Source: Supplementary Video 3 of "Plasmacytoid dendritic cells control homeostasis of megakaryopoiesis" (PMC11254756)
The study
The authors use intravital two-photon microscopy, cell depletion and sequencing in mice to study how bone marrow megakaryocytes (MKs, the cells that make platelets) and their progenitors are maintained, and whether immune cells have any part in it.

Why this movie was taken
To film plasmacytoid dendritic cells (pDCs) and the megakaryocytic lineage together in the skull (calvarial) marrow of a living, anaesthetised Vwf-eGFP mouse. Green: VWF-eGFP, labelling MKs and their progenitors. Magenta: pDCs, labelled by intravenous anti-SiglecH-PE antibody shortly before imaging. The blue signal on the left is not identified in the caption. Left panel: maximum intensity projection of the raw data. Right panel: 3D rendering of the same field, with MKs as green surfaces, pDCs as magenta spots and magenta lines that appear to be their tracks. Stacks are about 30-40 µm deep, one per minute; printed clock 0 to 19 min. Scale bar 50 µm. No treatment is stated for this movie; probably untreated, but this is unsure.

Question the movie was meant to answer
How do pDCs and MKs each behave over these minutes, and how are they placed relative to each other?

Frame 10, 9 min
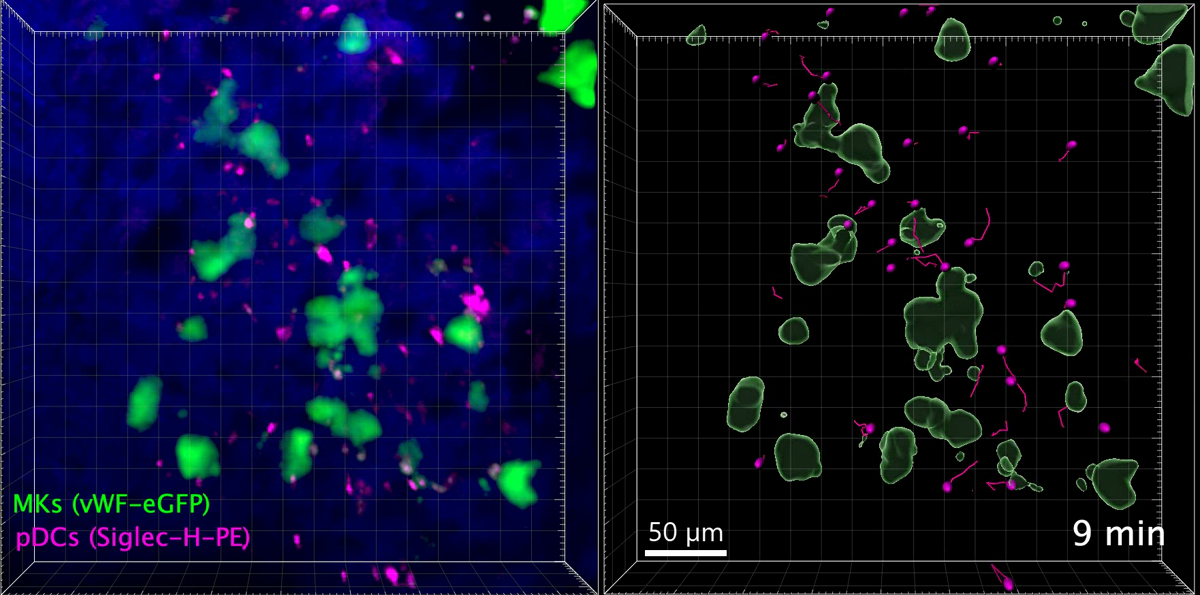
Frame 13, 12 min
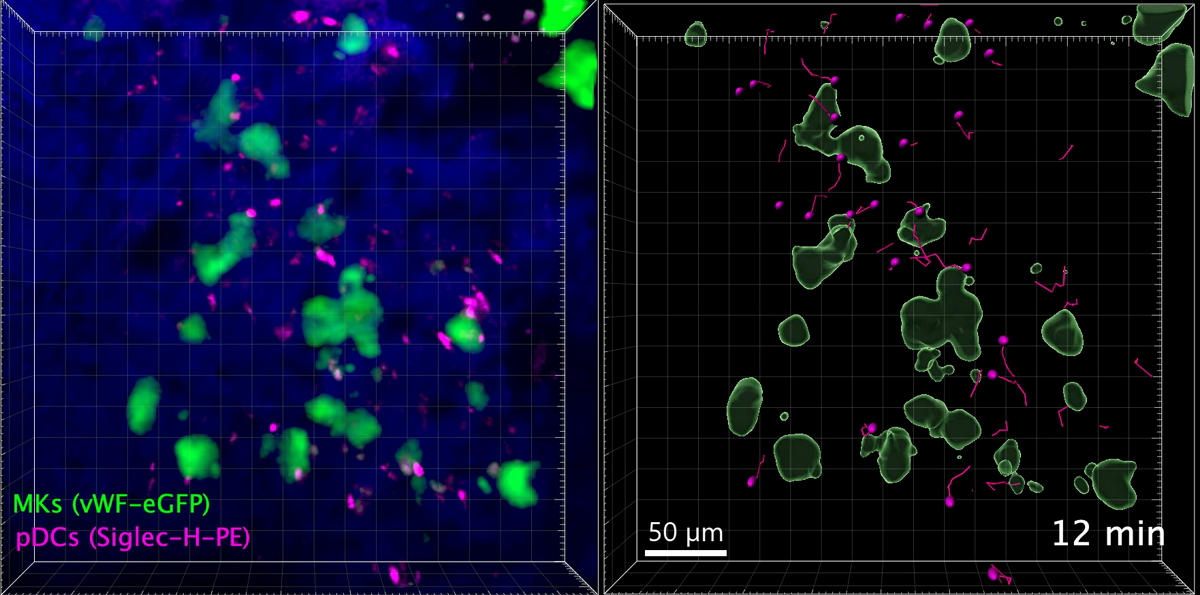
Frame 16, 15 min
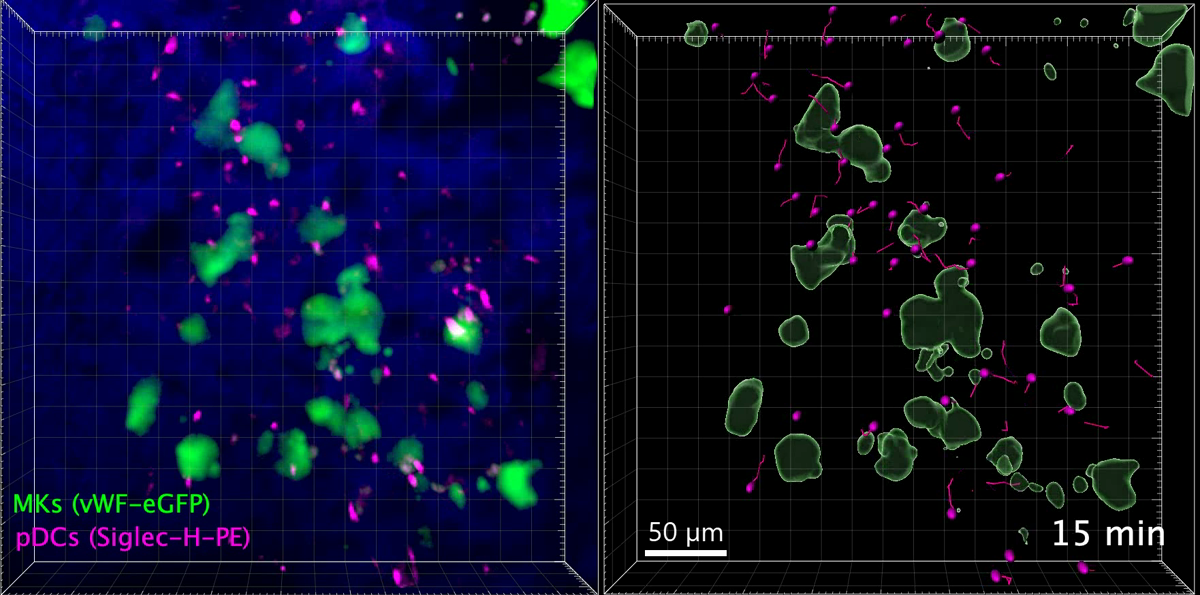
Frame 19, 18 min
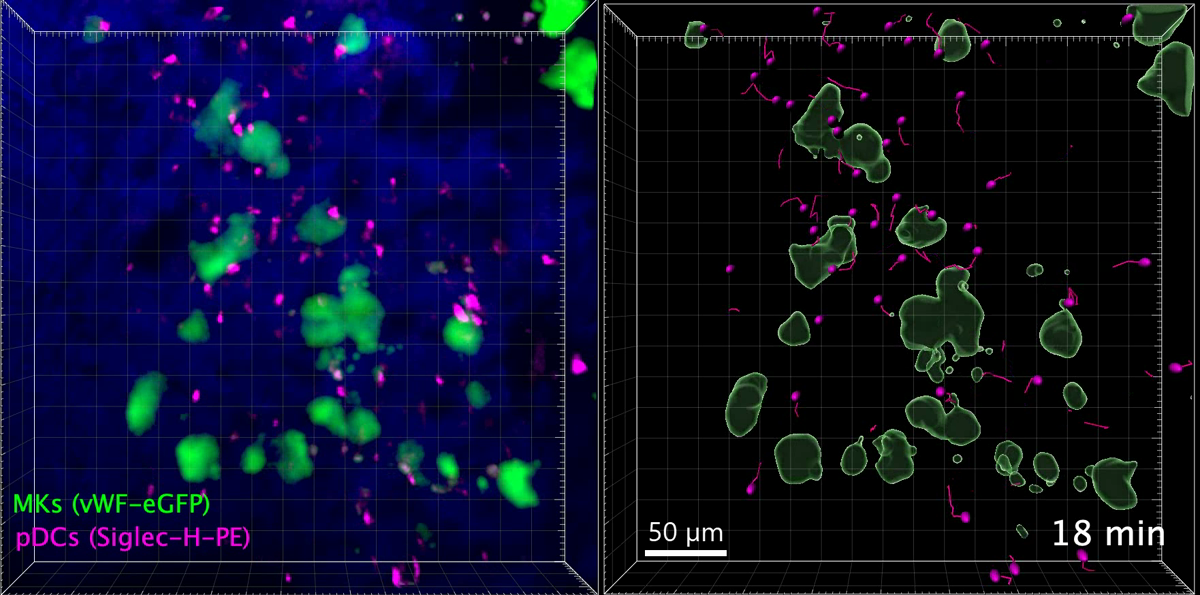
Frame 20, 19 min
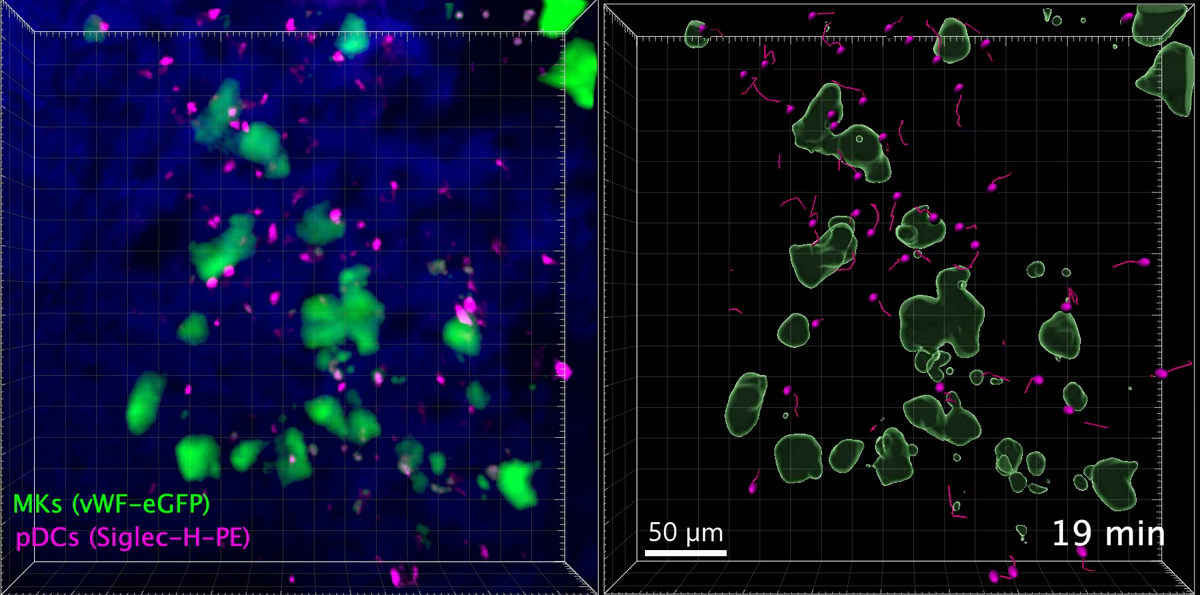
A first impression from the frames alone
A smaller eGFP cell joins or emerges from an MK, then separates as a teardrop with a trailing tail. Seen: a faint oval body beside this MK at frames 14-16 abuts it at frames 17-18, then is a separate, much brighter rounded body at frame 19 and farther off with a tail at frame 20. The large MKs do not shift with it. Inference: it could be a motile VWF-positive progenitor or small MK leaving an MK's side, or a large MK fragment or protrusion being released. Either would be an uncommon live view of MK-lineage movement. Rising from a deeper plane may explain the brightening.

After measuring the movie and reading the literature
A small green body leaves a megakaryocyte's side
In living mouse bone marrow, 2 of 6 small green (VWF-eGFP) bodies travelled while the large megakaryocytes stayed put; one of them overlapped a megakaryocyte and then moved off with a tail, and is more likely a crawling progenitor than a broken-off piece, though this movie cannot prove it.

What cannot be settled comes first: there are no z-slices and no nuclear, progenitor or vessel label, so whether this body was a whole cell or a piece of the megakaryocyte (MK) is inferred, not shown.

What is seen, once: a dim oval about 10 µm wide lies beside an MK at frames 13-16, overlaps it at frames 17-18, and stands apart at frames 19-20, twice as bright, with a tail pointing back. Its in-plane path averages 4.3 µm/min, though the steps into and out of frame 18 are biased by overlap; the clean step is 6.9 µm in the last minute. Six of six resting green cells moved a median of 0.35-0.66 µm per frame, and the field is registered to 0.1 px.

How common is travel? Of five nearly pure-green small bodies that could be followed automatically, four stayed within 2.6 µm and one, body B at the lower right, went 25 µm in five minutes. With the hand-followed body A, 2 of 6 travelled. B is apart from any large MK when it appears, so small VWF-eGFP+ bodies in this field can travel without leaving an MK.

Was A a fragment? The evidence is mixed. During separation the MK's core signal was flat (148 to 143) and its outline did not shrink. But the core had already dimmed by about a quarter, from 198 at frame 3 to 143 at frame 15, before the body's side brightened from 21 to 96. Earlier transfer at a hidden depth is therefore possible. The test has no positive control, and a maximum projection does not conserve signal. Several other cells also brighten late, which a small depth shift could cause.

I favour a motile progenitor or small young MK (about 0.60) over a released fragment (about 0.22). Its 9-15 µm width fits the paper's MKPs, and the reporter was absent from other blood lineages tested (Extended Data Fig. 1c,f). Large detaching protrusions are nonetheless known (PMC6211653).

The source paper already reports small motile VWF-eGFP+ progenitors and sessile MKs, and PMC5527048 found MKs sessile at the same frame rate. Fig. 2a contains the teardrop, unremarked. What is left as new is narrow: a minute-scale example, and two short tracks faster than the roughly 1.3 µm/min average and 2 µm/min maximum in Fig. 1d. Both were noticed because they moved, so their speeds are a selected sample. No other movie of the paper can test repetition.

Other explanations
1) A large MK fragment or protrusion released: about 0.22. For: the core's earlier signal loss (about 55 units at frames 3-15 against a side gain of about 75 at frames 16-20), contact at frames 17-18, the tail, processes left on the MK edge. Against: no loss at the moment of separation; the loss began while the side was dim; a separate oval at frames 14-16. The signal test has no positive control (no known fragmentation at this frame rate) and a projection does not conserve signal, so it cannot exclude this.
2) Depth change or axial shift only: about 0.10. For: several green cells brighten late. Against: the 6.9 µm step after separation, while 4 of 5 other pure-green small bodies stay within 2.6 µm over their tracks.
3) Two different bodies mistaken for one across the overlap: about 0.07. Not testable at one frame per minute; travel after frame 19 survives, 'leaving the MK' does not.
4) Another eGFP+ cell: about 0.01. Extended Data Fig. 1f shows no overlap of VWF-eGFP with granulocyte, lymphocyte or erythroid markers (n = 1); stem cells are not tested there.

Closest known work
Nearest: PMC11254756 (the source, opened): same reporter and site, motile small VWF-eGFP+ cells and sessile MKs. Left as new: one minute-scale example of such a body leaving an MK's side, and apparent speeds above its plotted range in two bodies.
PMC5527048 (opened): skull two-photon imaging at 1 frame/min, MKs sessile at 0.38 ± 0.47 µm/min; agrees for large cells, does not cover these small bodies in the passages read.
PMC6211653 (opened): MKs enter sinusoids mostly as large protrusions (>3 µm) that can detach; nearest match to the fragment rival, with vessel labels and electron microscopy missing here.
PMC10572188 (abstract only): embryonic platelets released by membrane buds; a different stage.

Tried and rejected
Lateral drift: rejected. Repeated frames: none. pDC label or autofluorescence for A: rejected by red/green ratio of about 0.01-0.03 against 0.7 and above for static grey bodies. Signal conservation: first read as arguing against pinch-off; over the whole movie it is mixed, because the MK core dims before the body brightens. Automatic tracking of A across the overlap failed, so A's path is hand-boxed. The left-edge measure at frame 18 was discarded (a static particle at (235,437) contaminates it). In the census, B's largest step was 15.6 µm against 11.3 µm by hand, because the segmentation merges with neighbours. Renderer necks at frames 13 and 17-18 were not taken as bridges.

